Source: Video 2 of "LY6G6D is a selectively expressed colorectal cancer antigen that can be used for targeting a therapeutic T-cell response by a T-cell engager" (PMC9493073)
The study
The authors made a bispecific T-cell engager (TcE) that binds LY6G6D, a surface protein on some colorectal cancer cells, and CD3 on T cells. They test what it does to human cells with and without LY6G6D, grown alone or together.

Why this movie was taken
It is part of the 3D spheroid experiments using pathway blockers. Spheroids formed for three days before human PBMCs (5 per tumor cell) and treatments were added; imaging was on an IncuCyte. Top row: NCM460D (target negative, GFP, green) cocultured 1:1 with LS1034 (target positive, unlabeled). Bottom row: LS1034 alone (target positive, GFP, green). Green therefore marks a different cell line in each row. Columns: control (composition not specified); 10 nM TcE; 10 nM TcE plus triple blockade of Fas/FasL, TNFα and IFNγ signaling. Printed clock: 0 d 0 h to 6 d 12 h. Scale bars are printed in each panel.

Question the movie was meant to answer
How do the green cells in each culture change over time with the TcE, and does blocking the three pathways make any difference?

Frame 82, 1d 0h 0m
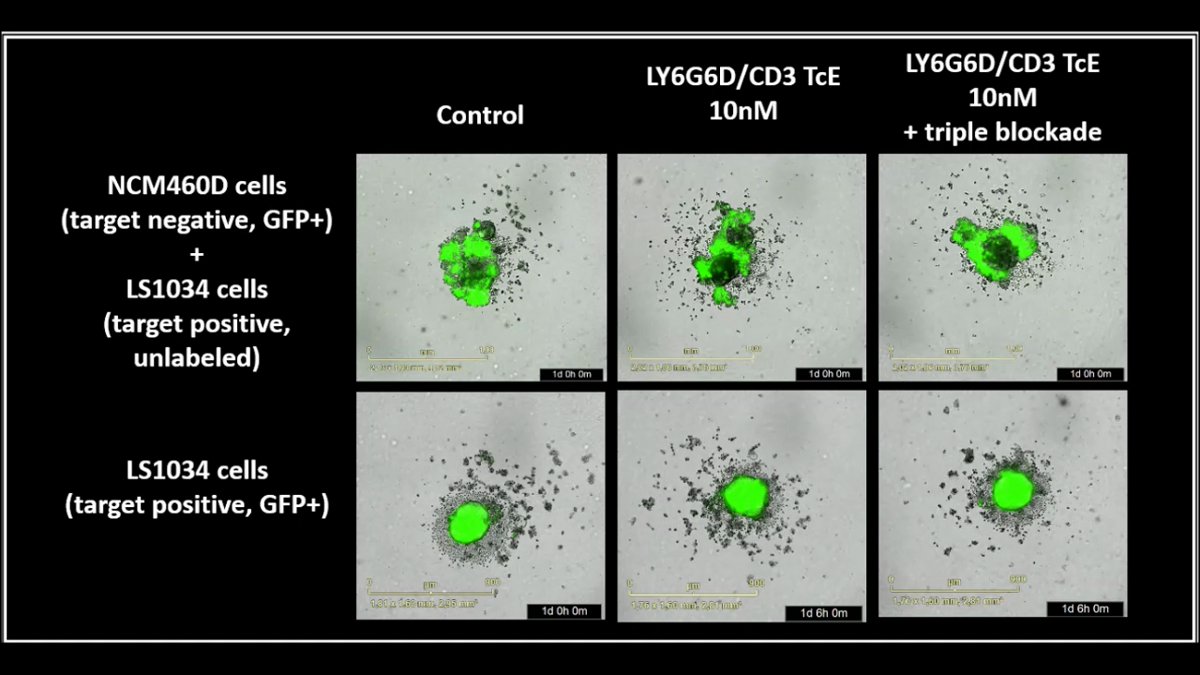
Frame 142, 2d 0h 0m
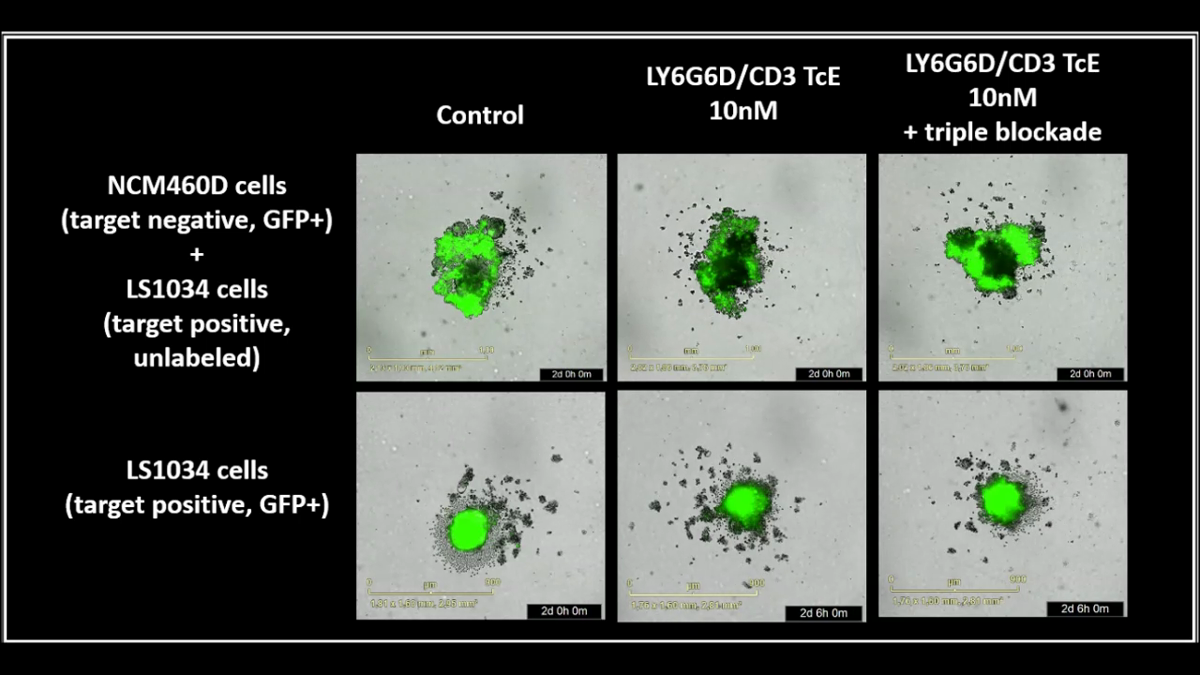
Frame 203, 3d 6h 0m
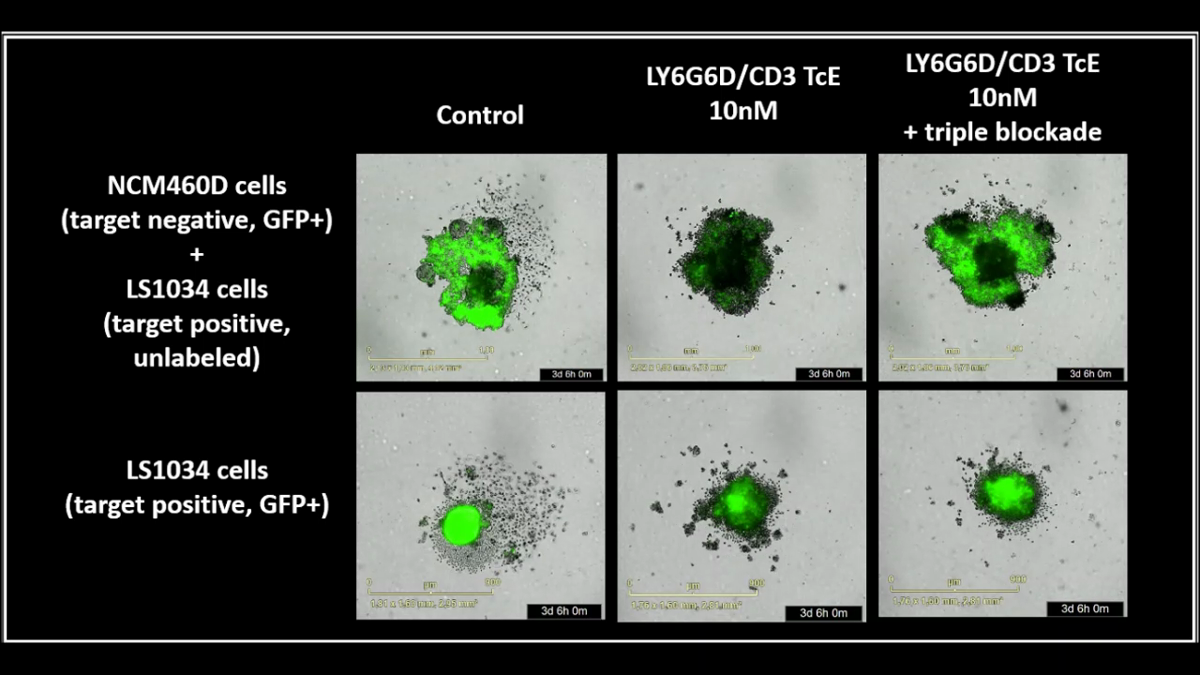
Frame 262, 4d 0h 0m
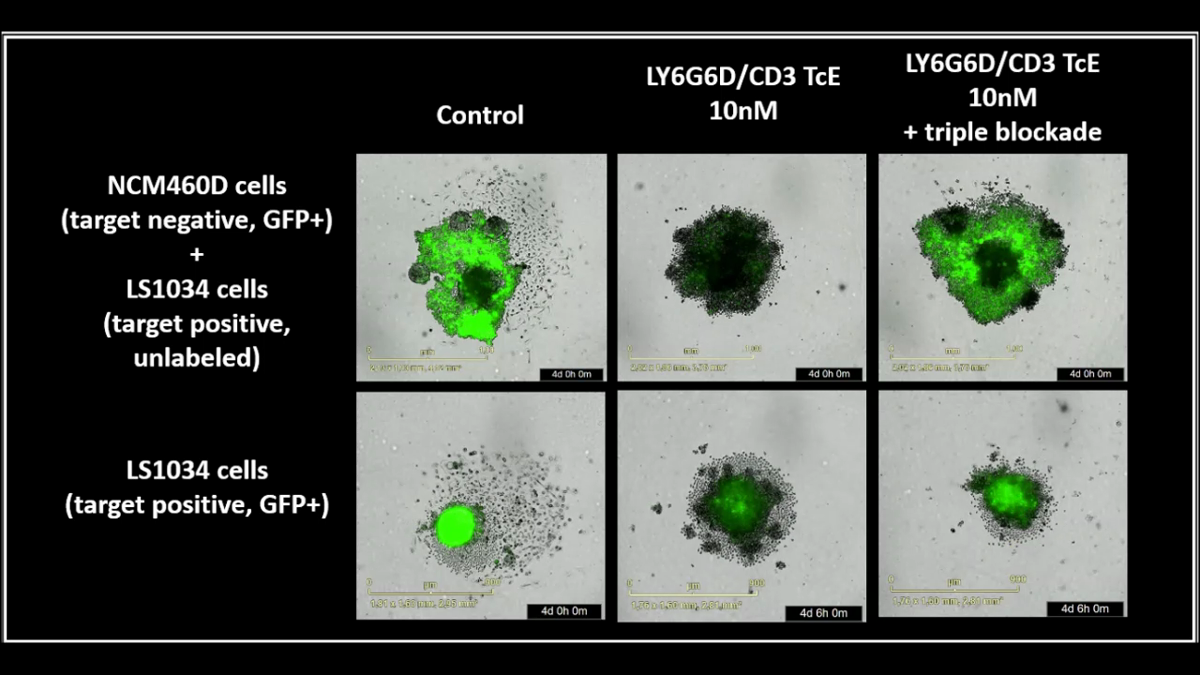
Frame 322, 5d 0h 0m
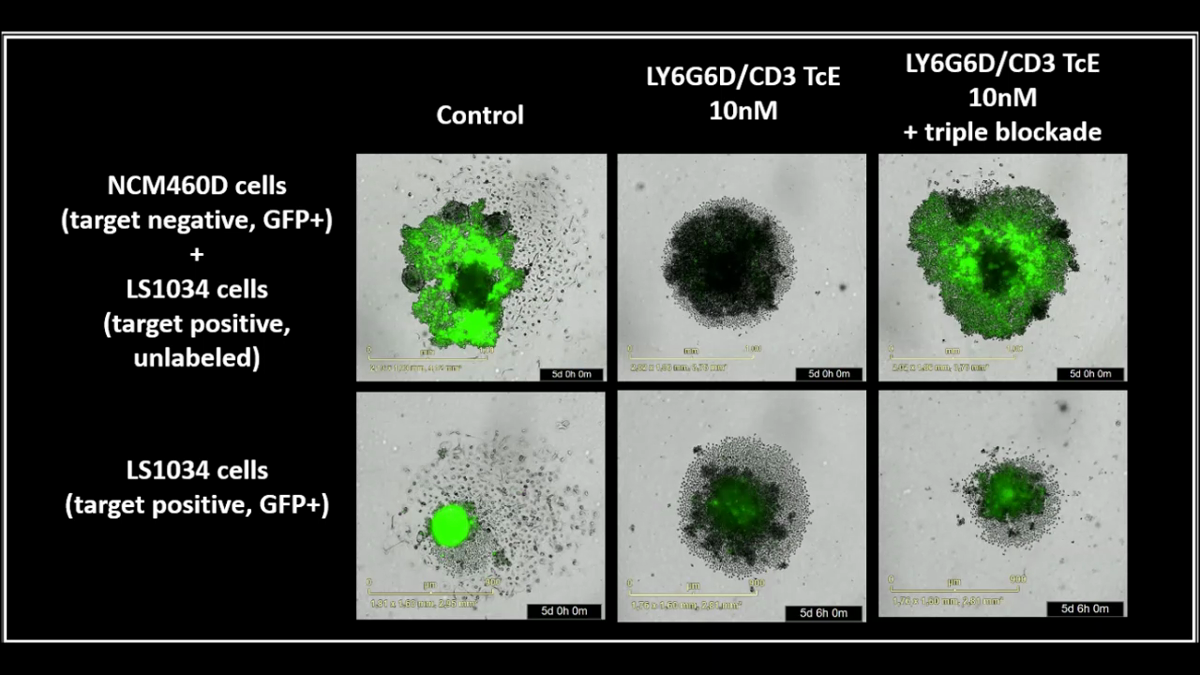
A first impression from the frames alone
Antigen-negative bystanders lose GFP before the cells the engager can bind. Seen: with TcE, NCM460D lobes are patchy by about 2 d, roughly 30% of peak at 3 d 6 h and traces by 4 d 12 h. LS1034 alone still has a bright core at 3 d 6 h and a dim core at 6 d 12 h. Direct killing would be expected to come first, because synapses on LY6G6D-positive cells must supply the bystander signal. Inference: NCM460D may be unusually sensitive to Fas, TNFα or IFNγ, or the looser mixed spheroid may let T cells in sooner than compact LS1034. Saturated LS1034 GFP could hide early loss, and LS1034 killing inside the mixed spheroid is not visible.

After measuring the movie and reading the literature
Bystander cells fade faster than targeted cells
In one well each, green bystander cells in a mixed spheroid faded faster than green target cells grown alone, but both began to fade within about 6-12 hours of each other, so the movie does not show that bystanders start dying first.

The engager should kill LY6G6D-positive LS1034 directly, and NCM460D only after T cells are activated on LS1034. The movie cannot show which dies first: it has no death dye, LS1034 is unlabelled in the mixed spheroid, and the two green populations sit in different wells, one each.

What is seen is a faster loss of displayed green from NCM460D. In the mixed spheroid it is at 39% of peak at 3 d 6 h and 2% at 4 d 12 h; LS1034 alone is at 80% and 54%, ending at 29%. Half-loss is at 71 h and 112 h. Controls do not fade. NCM460D loss in the mixed spheroid repeats in Video 1, 1 of 1 other movie, and is absent in NCM460D alone; that movie has no green LS1034.

"Before" is not supported for onset. The brightest LS1034 pixels sit at the display ceiling to 72 h, but pixels below it begin falling at 36-42 h, when untreated LS1034 does not; NCM460D begins at about 36 h. The later finish is not only saturation. In one unsaturated rank band half-loss is at 66 h for NCM460D and 96 h for LS1034, and a brighter, clipped NCM460D curve fits those bands badly. So the lines start about together and LS1034 finishes later. I think a compact ball eroded from outside is the likeliest reason (about 60% with saturation as a contributor), but this is inferred; greater NCM460D sensitivity (20%) is untested. Similar Fas staining and near-equal 2D killing at 48 h speak against sensitivity.

Non-green nodules in both TcE-treated mixed spheroids (2 of 2) darken before NCM460D green falls. In Video 1 they are black more often than NCM460D areas (53% against 32% at 24 h), but mean brightness is equal and NCM460D also darkens early. This may be T-cell cover and does not settle order.

The paper plots spheroids only at day 7, when both lines are near zero at 10 nM (Fig 6), and does not compare speeds in 3D. In 2D HEK293 it puts bystander death about nine hours later (Fig 5G). The nearest paper, PMC11967296, finds HER2-negative tumoroids lagging by about 12 h. What remains new is a slower finish in one compact target spheroid, confounded by cell line, shape and brightness. Two colours in one unsaturated spheroid would decide it.

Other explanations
1. Saturation alone, 10%: hides early loss in the core, but fails in unsaturated bands.
2. NCM460D intrinsically more sensitive to FasL, TNFα or IFNγ, 20%. For: triple blockade rescues it; the completion gap survives outside saturation. Against: Fas staining is similar on both lines; in 2D both are nearly gone at 48 h at 0.25 nM (Fig 5D). Blockade also delays LS1034 (half of peak 127.5 h against 111.8 h), so these signals may contribute to LS1034 loss as well.
3. Different target load, GFP persistence in dead LS1034 debris, or dark T-cell masses screening NCM460D green, 10%. For: mixed wells have 1:1 cells; a dim LS1034 core persists to 6.5 d; mixed body turns nearly black. Against screening alone: green stays in the blocked spheroid, which also has black masses.
Bleaching is rejected: controls keep or gain green.

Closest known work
Nearest: PMC11967296 (opened, passages): CD3xHER2 printed tumoroids, both populations followed; HER2-positive half lost at 12 h, HER2-negative 200 µm away at about 24 h, through IFNγ and TNFα. Same 3D bystander question; there the target goes first, in matched tumoroids.
PMC9493073 (source, opened): same cells; 2D HEK293 bystanders about 9 h later; spheroids only at day 7.
PMC5570333 (opened, passages): EGFR BiTE; target lysis in minutes, bystander lysis in hours after ICAM-1/FAS induction; no spheroids in the passages read.
PMC11225608 (opened, passages): FAP CAR-T bystander killing after antigen-positive activation; no comparable order in passages read.
PMC8771540 (not opened, search abstract): colon spheroids with CEA-CD3 engagers.
Left as new: only a slower completion of green loss in LS1034 alone than in mixed NCM460D, one well each, with different cell lines, shapes and brightness.

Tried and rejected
My first reading, that saturation explains most of the lag, came out against in a check: a brighter clipped NCM460D curve fits only the top 300 pixels moderately and fails in less saturated bands. The claim that nodules darken first was narrowed: black fraction favours it in Video 1, mean brightness does not, and Video 2 shows NCM460D darkening too. Panel desynchronisation and bleaching rejected. Video 1 numbers in a check used the wrong layout and were discarded (repeated). Non-green segmentation in a check caught T-cell halo and was not used; enclosed regions in a check are small (140 and 210 px) and absent in the Video 2 control. Dose inversion dropped. Searches gave no report of bystanders lost first.

